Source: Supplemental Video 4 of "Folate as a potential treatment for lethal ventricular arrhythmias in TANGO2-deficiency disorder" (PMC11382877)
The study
The authors reprogram skin fibroblasts from two patients with TANGO2-deficiency disorder into induced pluripotent stem cells (iPSCs), differentiate these into cardiomyocytes (iPSC-CMs), and compare them with matched control lines in which TANGO2 is restored by adenovirus or by CRISPR correction. They study the cells' electrical behaviour and test vitamin treatments.

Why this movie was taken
It is part of the basic description of the cell lines. It shows TAN002 iPSC-CMs, from a male patient homozygous for the TANGO2 missense variant G154R, after differentiation and before replating. Companion movies show the same line after replating, the corrected line, and the other patient's line. No treatment is stated. It is a single panel with black borders; it appears to be transmitted light, with no fluorescent marker described. Day of differentiation, frame interval, magnification and scale are not given, and no clock or scale bar is visible in the two frames seen.

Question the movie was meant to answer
What do the differentiated cells look like in the dish, and is there any movement in the culture; if so, where and with what pattern over time?

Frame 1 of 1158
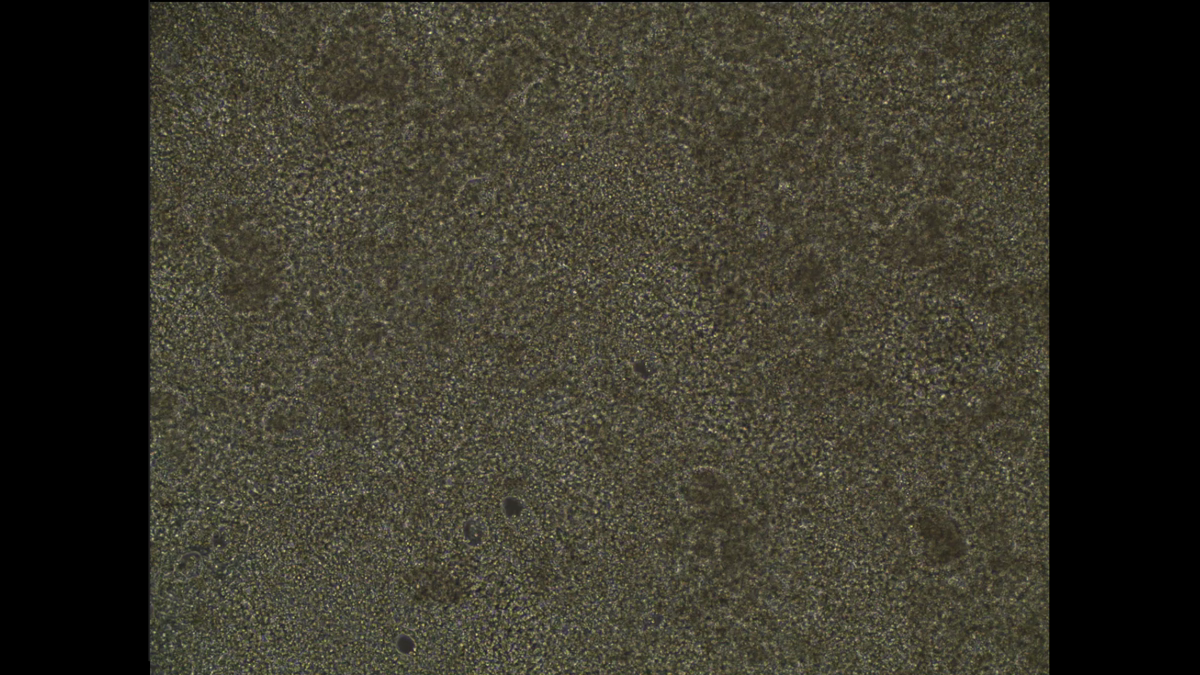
This is a crowded sheet of heart muscle cells made from a patient's iPSCs, homozygous for TANGO2 G154R, still in the dish where they differentiated. In such cultures, some cells depolarise spontaneously; sodium and L-type calcium channels carry the action potential, calcium entry triggers further release through ryanodine receptors, and myosin pulls on actin. Gap junctions pass the depolarisation on, so coupled cells can twitch as one. TANGO2's molecular role is unsettled, with proposals including membrane trafficking and lipid metabolism, but patients lacking it suffer metabolic crises with dangerous arrhythmias. The movie asks a basic question: do these mutant cells contract, and is the contraction local or shared?

The cells have packed into a nearly continuous layer, giving a dense grain of small refractile points in which individual borders and sarcomeres cannot be resolved. The layer is uneven: darker, blurred patches are probably where cells have piled up into thicker clusters, as is common before replating. A few smooth, sharply rimmed round spots lack the cellular grain and are probably small openings in the sheet. Nothing here distinguishes cardiomyocytes from any non-muscle cells, and one still frame cannot show beating, so the cells' contractile state remains open.

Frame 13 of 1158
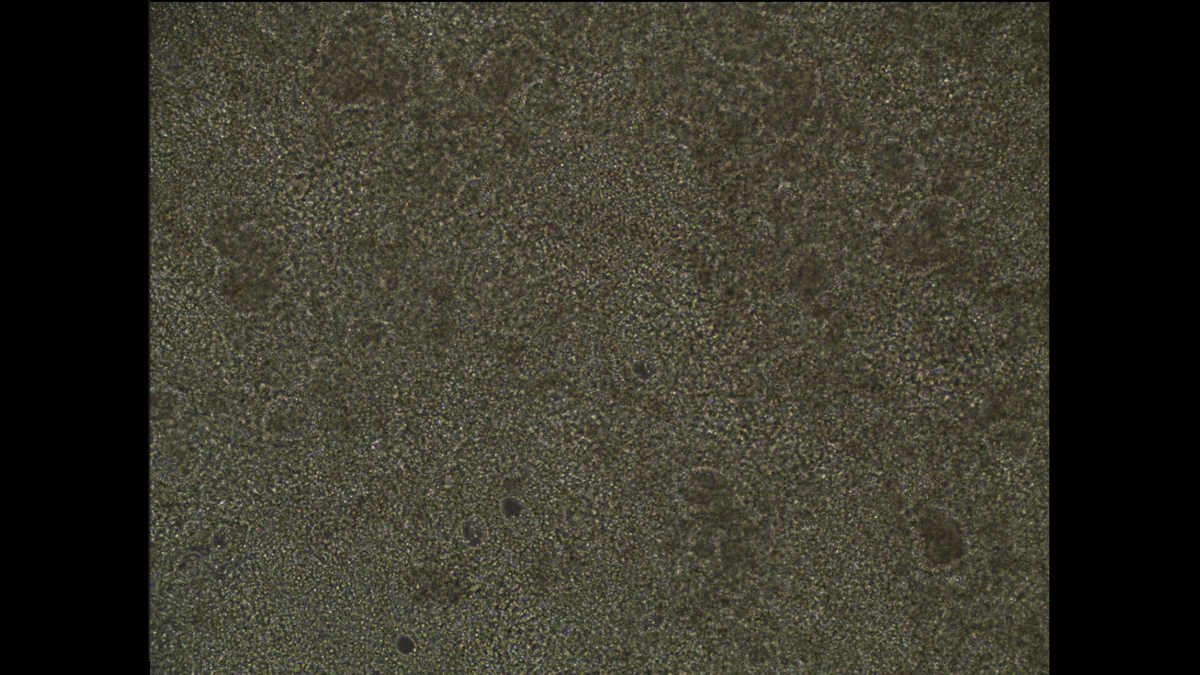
The right side of the sheet is already contracting as the movie opens, and this interval catches the end of that contraction. At frame 1 the tissue to the right of the central opening is drawn together; the shortened zone then moves to the right edge and reaches the area of the far-right cluster by frame 13, while the tissue it leaves behind spreads out again. Cells there shift by about 2–4 pixels. The left side moves much less, mostly as the sheet slackens, and shows no contraction of its own.

A shortened zone that travels, with relaxation behind it, fits a contraction passing from cell to cell rather than the whole layer twitching at once. Known physiology would explain this by depolarisation spreading through gap junctions and releasing calcium in each group of cells in turn, but neither is imaged here. The picture refreshes only about every seven frames, so this interval holds just three separate views. So these G154R cells can shorten, at least on the right; whether the movement repeats remains open.

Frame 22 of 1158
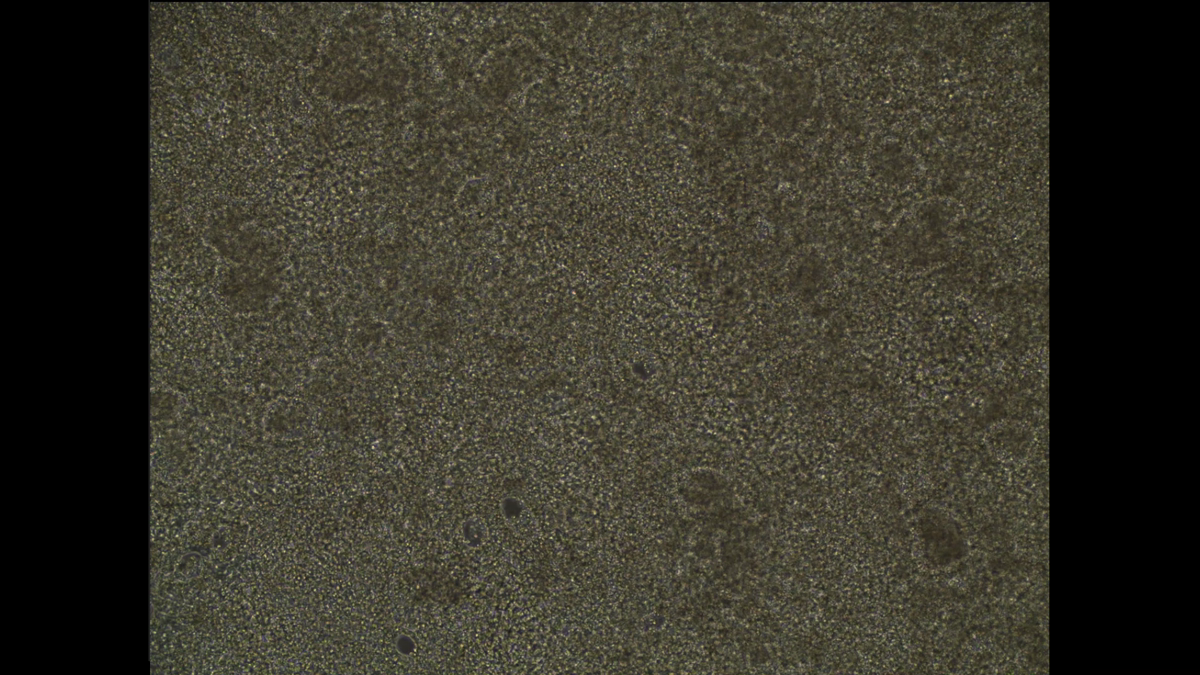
The contraction is leaving the sheet at its lower right, and the right side is relaxing. The tissue around and below the far-right cluster, shortened at frame 13, has largely let go by frame 19, with only weak shortening left along the bottom edge beside it. Cells there shift by up to nearly two pixels, while the layer near the left openings stays almost still. The small changes on the right are therefore real movement, the tail of the contraction seen before.

Relaxation follows the same order as shortening: the tissue nearer the centre slackened first and the lower-right corner last. This is expected if calcium is pumped back, and cross-bridges detach, in each group of cells in turn. Passive recoil of the stretched sheet would add to it. The left side is at rest for now, which could mean that it is between contractions or that it does not contract; this interval cannot separate the two.

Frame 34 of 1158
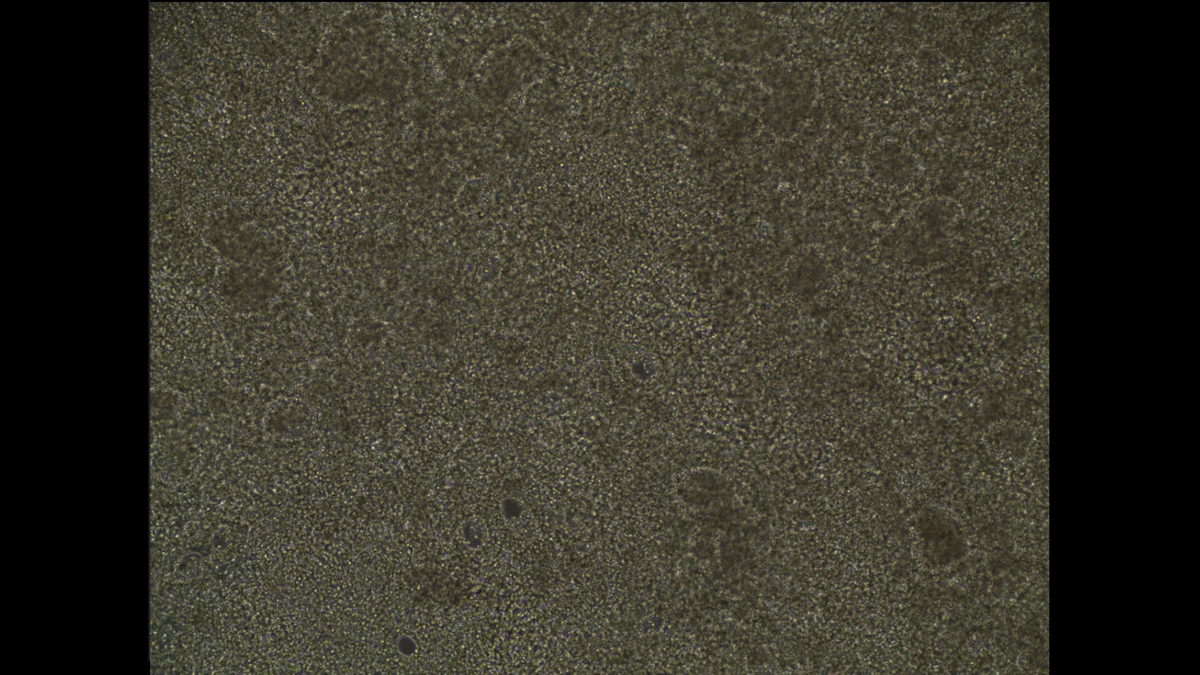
The right side finishes relaxing, and the lowest tissue begins to be drawn toward the bottom edge. The right side drifts back by about one pixel and the upper part of the sheet is nearly still. Along the bottom, between the lower-middle cluster and the lowest opening, cells start to shift downward; the lowest opening moves about one pixel down and toward the centre, and the paired openings follow less.

The pull is strongest at the bottom edge and fades upward, so the cells doing the work probably lie just outside the view and tow their neighbours through cell–cell junctions. This comes soon after the earlier contraction left at the lower right, so that contraction may be continuing below the field. A separate group of cells starting its own contraction is equally possible. The rest of the layer is mechanically quiet, as expected while calcium is low.

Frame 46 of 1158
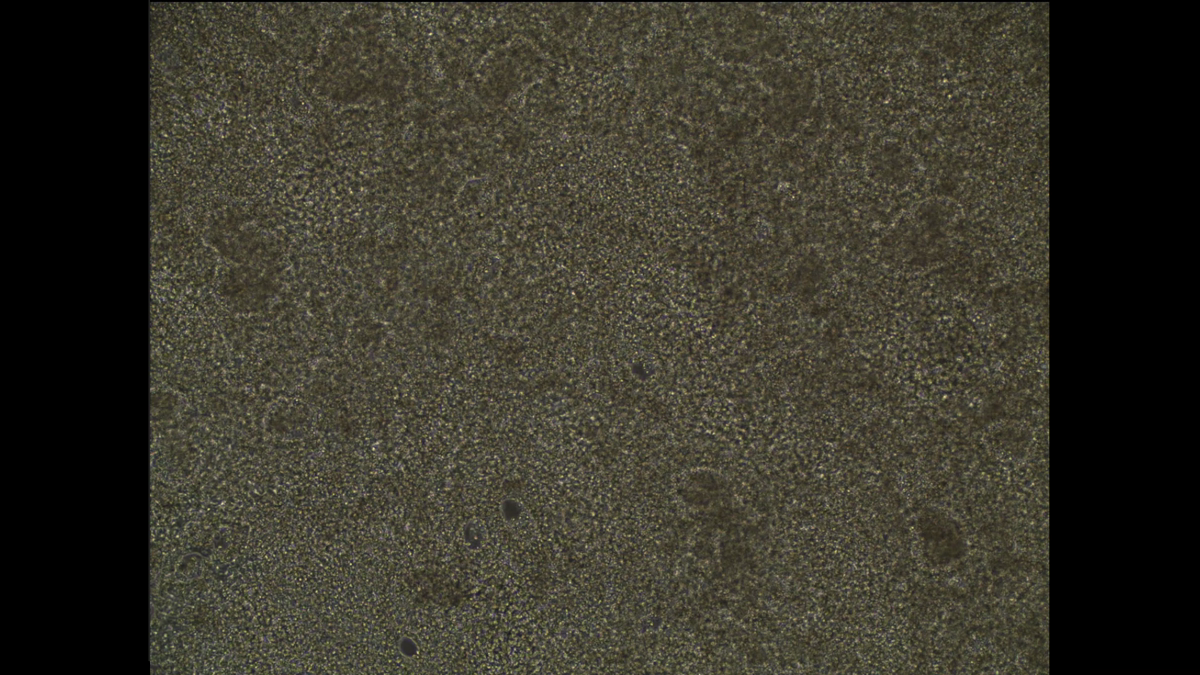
A new contraction is beginning at the bottom of the sheet, near the lowest opening. By the picture that appears at frame 39, cells from the left, right and above are all drawn toward one stretch of the bottom edge, and the tissue there has shortened. The lowest opening is carried about two pixels toward it, down and slightly inward; the paired openings move about one pixel. The upper layer and the thick clusters on the right barely move.

Convergence from several sides marks active shortening rather than drift of the dish or slow settling, which would carry everything one way. The source straddles the edge of the view, so its full extent and starting point are hidden. The surrounding cells are being stretched rather than contracting, and their displacement fades with distance because the sheet and its attachments take up the pull. Whether the contraction will spread into that stretched tissue is not yet visible.

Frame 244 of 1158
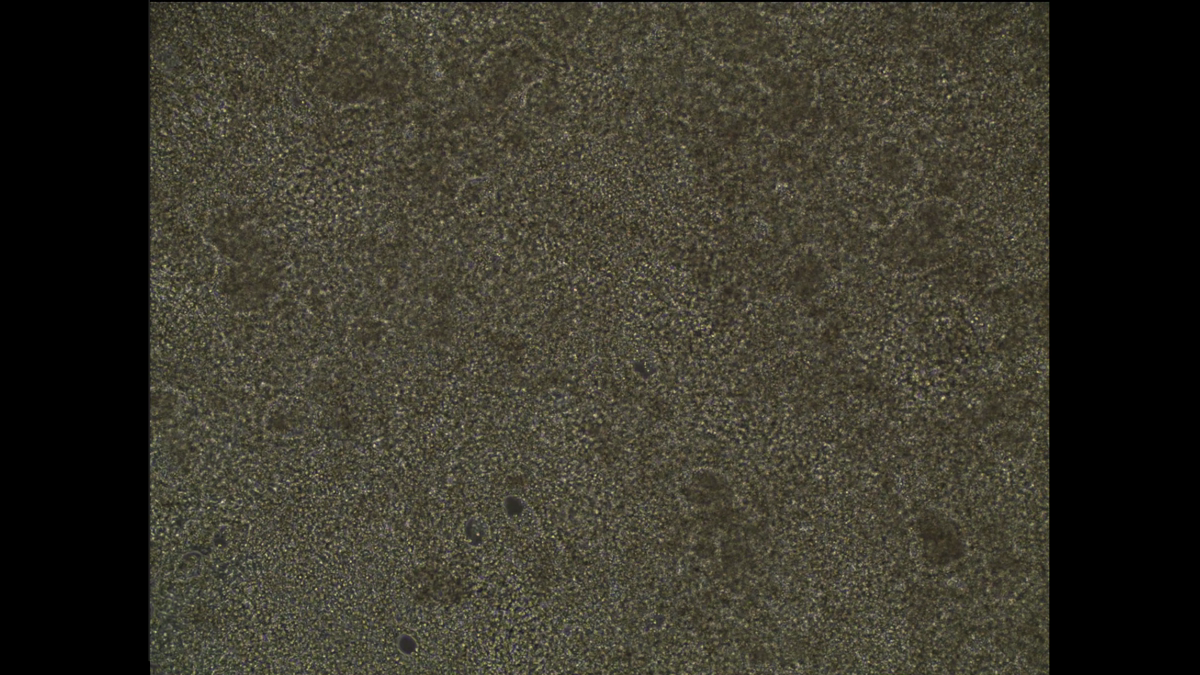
The whole sheet is beating, and each contraction travels across it. Shortening builds at the lower left around frames 47–55, moves up the left side and across the upper middle by about 69, and reaches the far-right cluster near 90. The next beat repeats this course from about 125 to 167. Between these beats a weaker contraction runs leftward along the bottom edge, from about 95 to 117, and joins the next one at the lower left. The openings are tugged different ways at different moments because the contraction reaches them in turn.

A contraction that nearly returns to its start suggests an impulse circulating through coupled cells, partly outside the view. Such re-entry is known in cardiac cell layers (PMC4452796), but repeated firing by pacemaker cells near the lower-left edge could look similar. The rhythm then breaks: at about 195 the lower right contracts while the left wave is still advancing, the two fronts meet near 201–209, and the left contracts again after 34 frames instead of about 65–70. Two regions can therefore start a beat. Apart from beat phase, the layer keeps its arrangement.

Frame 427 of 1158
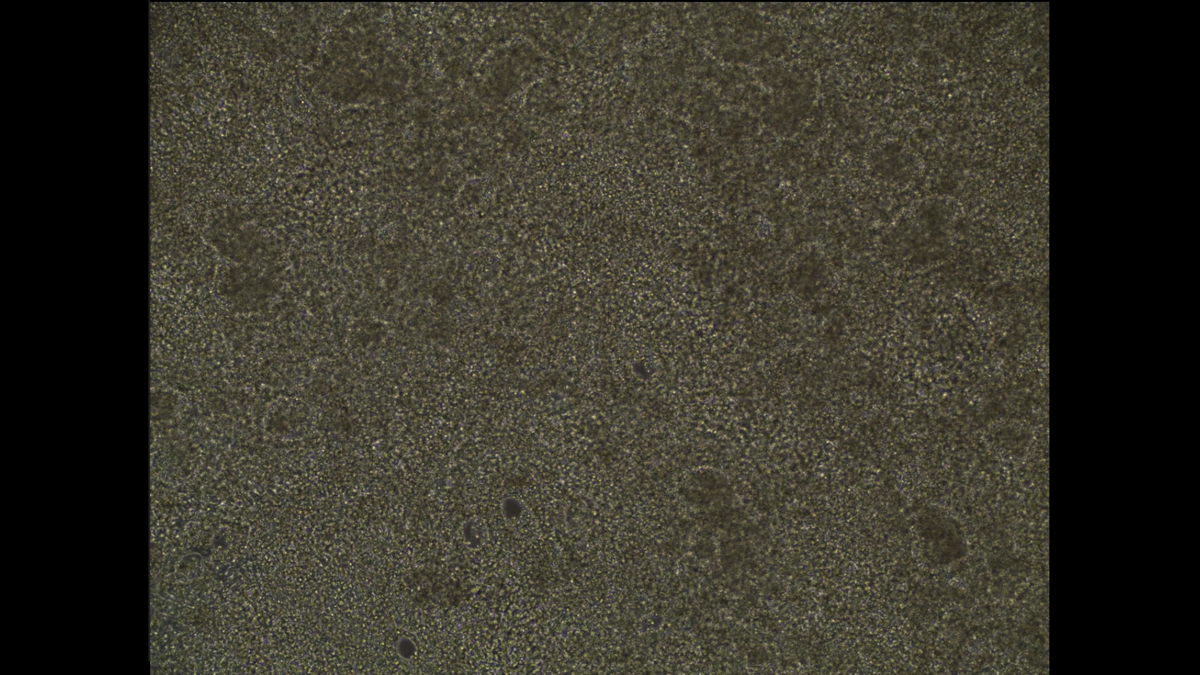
Contractions keep crossing the sheet from lower left to right, now about every 50–65 frames. Each starts near the lower-left edge, shortens the middle and then reaches the right. The paired openings show it passing: they are drawn outward by 2–3 pixels as the left side shortens up to frame 405, flip toward the centre at 411 as the tissue to their right shortens, stay there to about 419, and are nearly back by 425. The central opening swings across several pixels, and the tissue at the far-right cluster shortens too.

So the fast inward jump is the moment when the contraction passes the openings and the direction of pull reverses, not one steady tug. The delay across the sheet fits conduction through coupled cells, though excitation and shortening need not follow the same order in iPSC-CM sheets (PMC7511828).

The lower right is also starting to act for itself. It shortens at about 363, and again at 405, before the wave from the left arrives, so a second source or an early returning impulse is probably sharing control of the rhythm. The layer remains intact.

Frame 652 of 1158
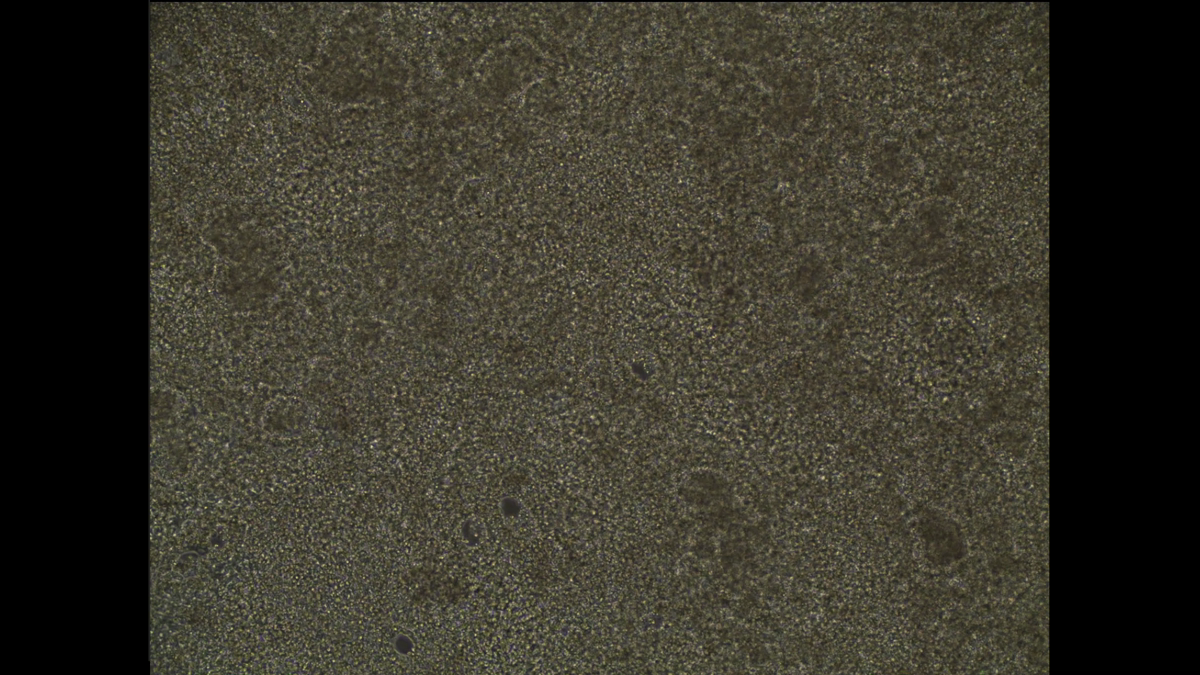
The beat has changed direction. Near frame 439 the lower right contracts while the left is only beginning its own beat; the two fronts meet on the left side around 453, and then the sheet rests, almost motionless, from about 481 to 503. When beating resumes near 509, every contraction starts at the lower right and sweeps to the upper left, crossing in about 35 frames and repeating about every 48.

The openings now respond in the opposite order. The paired ones are drawn about three pixels toward the lower right as the wave approaches at 615–621, flip up and outward at 629 as it passes, and are nearly back by 651, when the lower right is shortening again. The lowest opening follows slightly later, and the central one moves in step and earlier.

Colliding waves extinguish each other because each meets refractory cells, which could have silenced the left-hand source or broken a circulating impulse and left the lower-right source in charge. That cause is a guess, since voltage is not imaged. Openings and clusters keep their arrangement through the change.

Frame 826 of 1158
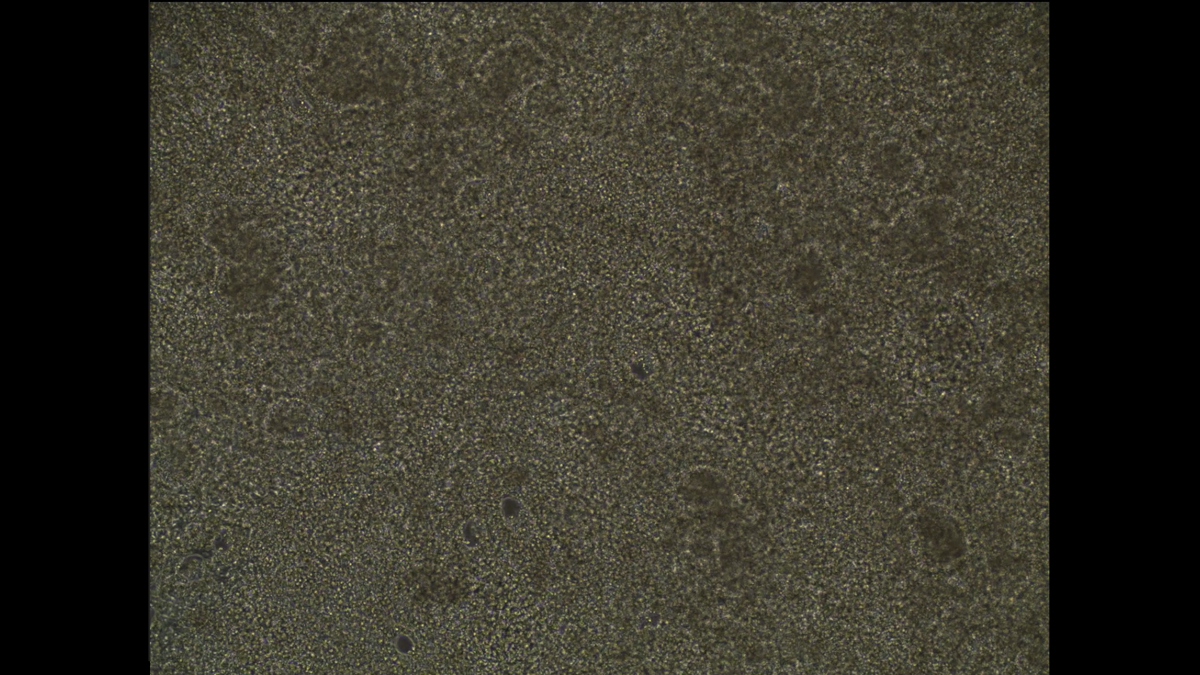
Contractions still sweep from lower right to upper left, and they have become more frequent. At the far-right cluster the beats arrive near frames 655, 700, 735, 776 and 810, so the interval falls from about 48 to 35–40 frames. With less time between beats, the lower right begins its next contraction while the upper left is still shortening from the last, as at about 769 and 805.

The openings show the passing wave. All three are drawn toward the lower right by 3–5 pixels at 783, have swung the other way by 797, and are drawn in again by 817 before flipping at about 825. The apparent return between beats is therefore only partly relaxation; the next contraction is already pulling.

Faster spontaneous depolarisation at the lower-right source, or a quicker circulating impulse, could shorten the interval; stage temperature could do the same. The wave keeps its direction and crosses the whole view, so conduction still follows each beat. The layer stays mechanically intact, and nothing here links the rate to G154R.

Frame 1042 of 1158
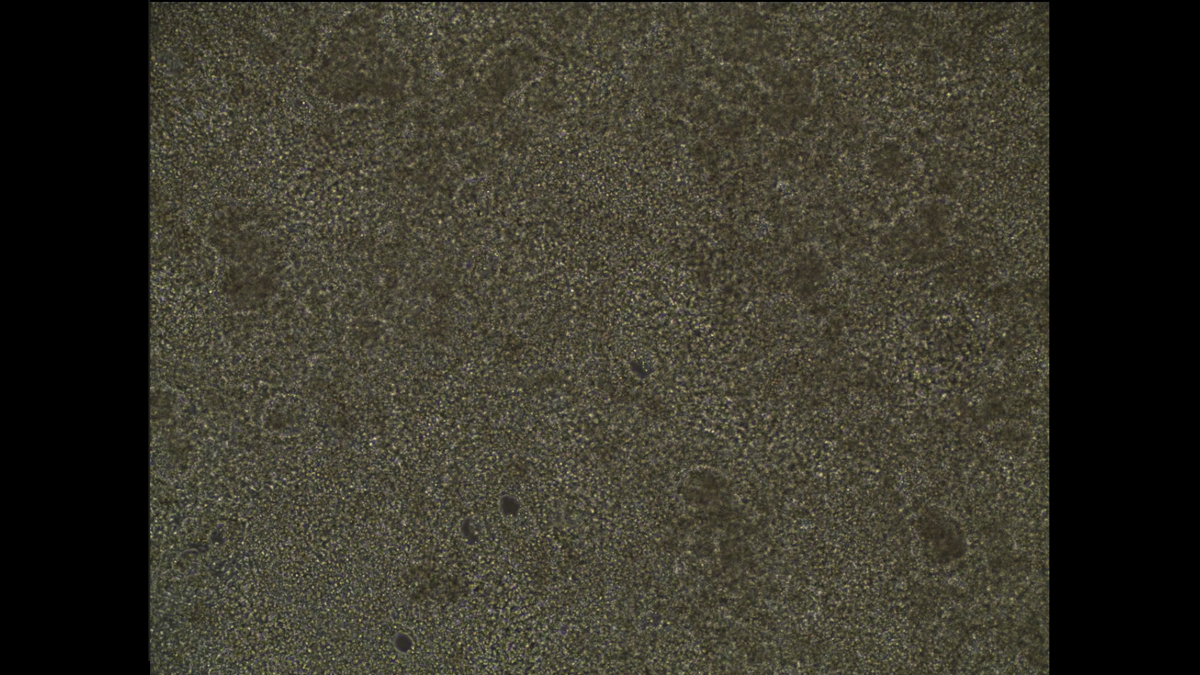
The sheet holds a fast, fairly even rhythm, with contractions still sweeping from lower right to upper left. Between about 826 and 1020 the paired openings are passed by a wave every 36–40 frames, so the quicker pace has lasted through some five intervals. Small variation of this kind is known in cardiac cell cultures (PMC9541716).

The last full beat shows the sequence. The lower right shortens from about 1001 and draws all three openings toward it by 3–4 pixels by 1007–1015. They flip the other way at 1021 as the wave passes, are furthest out at 1029, and ease back through 1042 as the tissue relaxes. The lower-middle cluster moves as much as the openings. The far-right one moves somewhat less, but its tissue shortens early in each beat, so it is part of the contracting layer rather than a still region.

By 1042 the lower right has not begun another contraction, though about 40 frames have passed since 1001, so the next beat may come late. Calcium should be low throughout the sheet in this rest. Openings and clusters return to nearly the same arrangement, with no visible tearing.

